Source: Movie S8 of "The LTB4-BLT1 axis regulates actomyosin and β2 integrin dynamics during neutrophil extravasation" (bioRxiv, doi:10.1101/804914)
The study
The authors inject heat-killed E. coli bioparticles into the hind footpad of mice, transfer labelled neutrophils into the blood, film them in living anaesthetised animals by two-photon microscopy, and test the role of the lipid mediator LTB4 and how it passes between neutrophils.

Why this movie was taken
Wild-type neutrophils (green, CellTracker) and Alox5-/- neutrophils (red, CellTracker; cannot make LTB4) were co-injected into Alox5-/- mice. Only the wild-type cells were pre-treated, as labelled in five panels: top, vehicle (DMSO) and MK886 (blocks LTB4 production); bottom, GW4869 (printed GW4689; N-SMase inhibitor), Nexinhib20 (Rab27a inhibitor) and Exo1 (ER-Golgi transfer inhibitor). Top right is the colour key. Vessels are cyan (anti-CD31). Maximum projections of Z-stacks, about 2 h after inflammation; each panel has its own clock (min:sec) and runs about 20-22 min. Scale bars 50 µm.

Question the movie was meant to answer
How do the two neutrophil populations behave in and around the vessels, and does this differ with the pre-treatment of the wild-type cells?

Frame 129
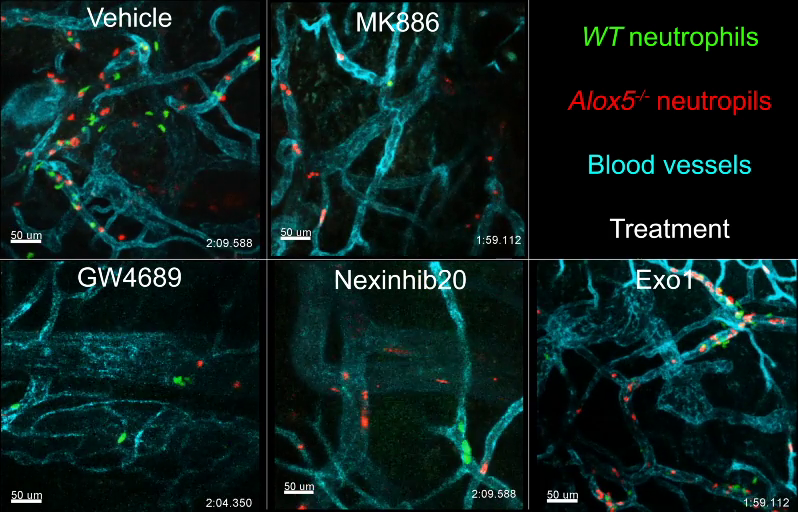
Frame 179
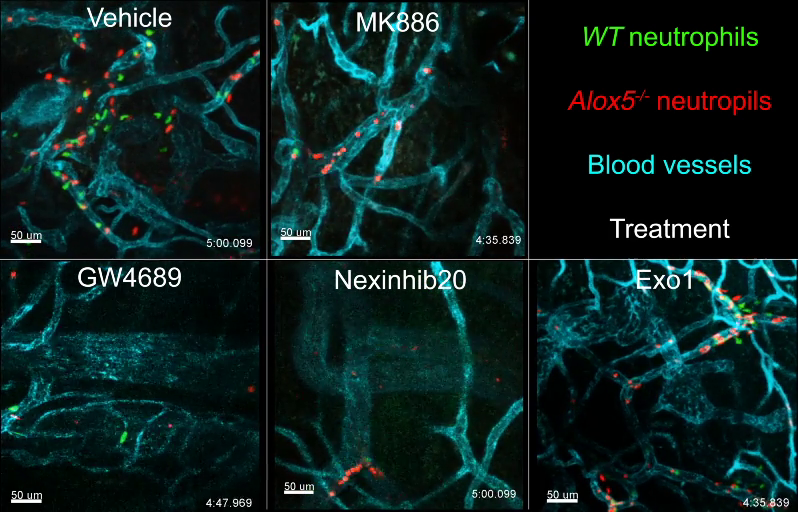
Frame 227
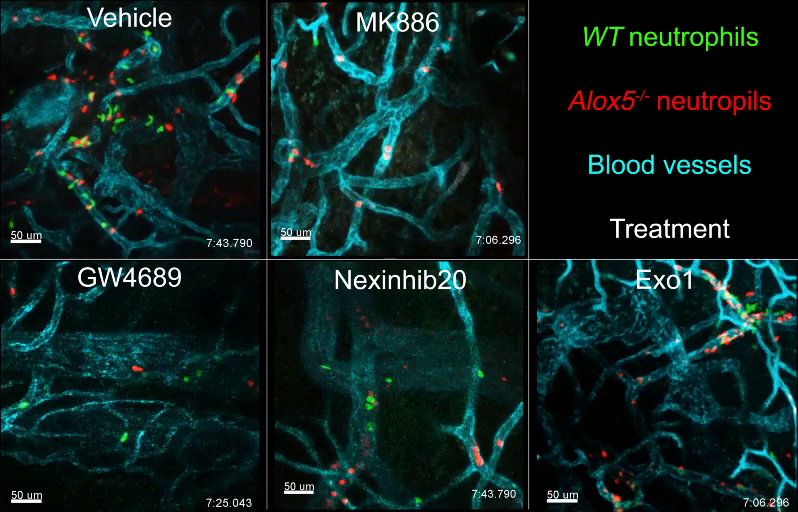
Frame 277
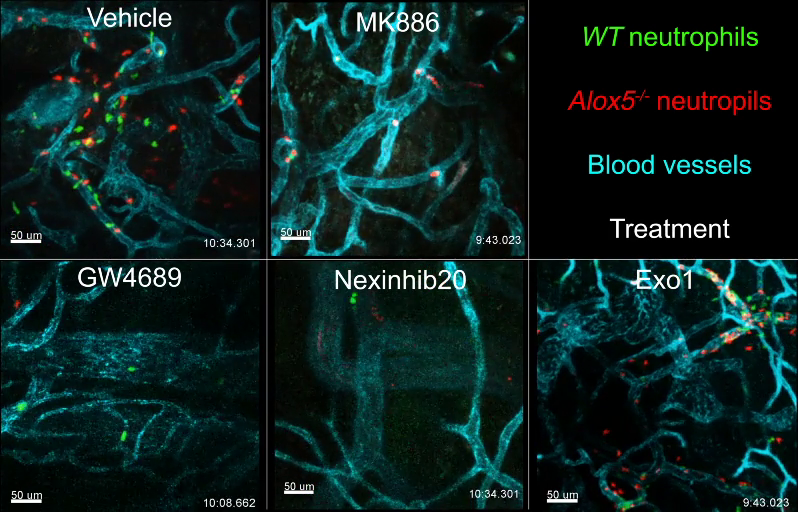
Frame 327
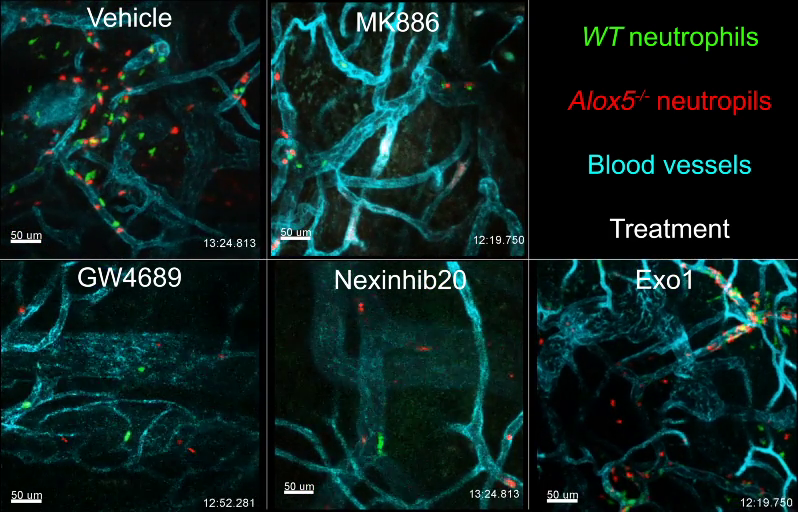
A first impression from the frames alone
Evenly spaced trails may record rolling, so capture could be intact while arrest fails. Seen: passing cells leave rows of discrete, fairly even spots (Nexinhib20 frames 113 and 125, MK886 frame 125). One MK886 trail spans very roughly 200 µm by the scale bar, and its stack lasts about 6.3 s. Inference: if one cell made that trail during one Z-stack, it moved at least about 30 µm/s. Established knowledge: that is in the range of selectin rolling, whereas free cells in wide venules usually move much faster and would rarely appear as several round spots. The treated fields may therefore keep tethering and rolling but lose the rolling-to-arrest step, where LTB4-BLT1 signalling to integrins would act. 'Swept through' would then be too simple.

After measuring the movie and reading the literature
Bead-like trails may be single rolling neutrophils
Rows of dots in two of the three fields where arrest is said to fail may each be one passing white cell caught several times in a depth scan, and the paper already plots that such cells roll but do not stop.

Neutrophils usually tether, roll, arrest and then leave a vessel. The first reader proposed that dotted trails in MK886 and Nexinhib20 are single rolling cells, so capture survives and only arrest fails.

The deciding test, which Z-plane each spot lies in, cannot be run on projections. The tests that can be run are mixed. The 200 µm row behind the original speed estimate is several clusters. In stacks holding both colours, only 6 of 14, 2 of 5 and 6 of 13 straight runs are one colour, above the permutation range in one region of three. Dimmer trail ends, expected of a cell crossing planes, are significant only in MK886.

The rows themselves are real: 47 straight same-colour runs of four or more spots against 13.8 expected after shuffling, with more even spacing. Repeated video frames do not create them. Taking one spot per plane, with the paper's 20-25 planes, gives medians of 36-61 µm/s. The detector sees only 8-23 µm spacing, so this is not a population speed. Shifts between stacks suggest 20-40 µm/s, at borderline significance. Rolling is plausible; reported mouse venous rolling is 61 µm/s unstimulated and 7 µm/s after LPS. Files of several cells and near-wall flow remain open.

A stricter count of short-lived runs finds 36 in Nexinhib20 (17 green) and 12 in MK886 (all red), none in Vehicle, Exo1 or GW4869. GW4869 should also block arrest, so trails do not follow inhibitor treatment generally. In MK886 nearly all belong to untreated Alox5-/- cells; this fits loss of a signal from their neighbours, but each panel is one field and vessel type may explain it. By eye, similar rows occur in S2 with untreated wild-type cells in uninflamed tissue and in S3 with Blt1-/- cells, but not clearly in S1 or S4.

The biology is already plotted. Fig. 5B shows rolling at about 86-97% and arrest at about 10% or less with three inhibitors; Fig. 1 shows the same for knockouts; Fig. S3 draws the proposed signalling and shows weaker adhesion in vitro. What remains as new is a modest methods point: the trails might give speeds within a stack, near the paper's 40 µm/s limit between rolling and free flow. Intact capture is untested: blood flow, cell flux and selectin dependence were not measured.

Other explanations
1. Several cells in file: supported by mixed-colour runs (8 of 14, 3 of 5, 7 of 13), bursts (Fano 1.7-3.8) and crowded rows; against, evenness and one-colour excess in 1 of 3 regions. 0.3.
2. Fast cell repeated by frame averaging in one plane: would be about tenfold faster and dimmer. Many spots saturate, but averaging is not stated, so not excluded. 0.1 (part of the single-cell case).
3. Near-wall free flow: not excluded. The paper's limit is 40 µm/s; 33-95% of measured runs exceed it depending on region and plane count, but the 8-23 µm window biases this. Slanted thin objects are commoner in the lower Nexinhib20 lane (74% of elongated objects over 10 degrees) than in the upper trail lane (18%), consistent with faster cells looking different; lane flow was not measured.
4. Duplicate frames: rejected.
5. Vessel choice: one field per treatment; GW4869 also has inhibitor but 0 runs. Not separable from treatment.

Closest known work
Nearest: the source preprint 804914 (opened), which states and plots that rolling rises while arrest falls; left over is only the reading of dot rows as a within-stack speed record. PMC12083915 (opened, passages): cites the published version for arrest and extravasation, adds platelet LTB4; differs, no trails in passages read. PMC3919751 (opened, passages): venous rolling 61 µm/s unstimulated, 28 after fluoxetine, 7.3 after LPS; same speed range, other vessel and method. PMC6071013 (opened, passages): intravital methods and rolling definitions; no Z-plane trail reading in passages read. PMC6699825, PMC8417109: abstracts only; capture, rolling, integrin arrest.

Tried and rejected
Nearest-neighbour colour: above chance in 1 of 3 regions (0.67 vs 0.50; others 0.48 vs 0.44, 0.64 vs 0.60, within permutation range). Run-level colour: above range in 1 of 3. Bell-shaped brightness: significant in 1 of 3. Nexinhib20 green vertical lag: no signal (z at most 1.9, null 4.0). MK886 vertical vessel lag: dominated by persistent signal, unused. Stationary-cell brightness reference unstable (7-165). Elongation alone cannot mark speed because slow spots fuse into bars. S2 spot count failed. Component transient fractions (GW4869 0.07-0.08) agree with no runs there.

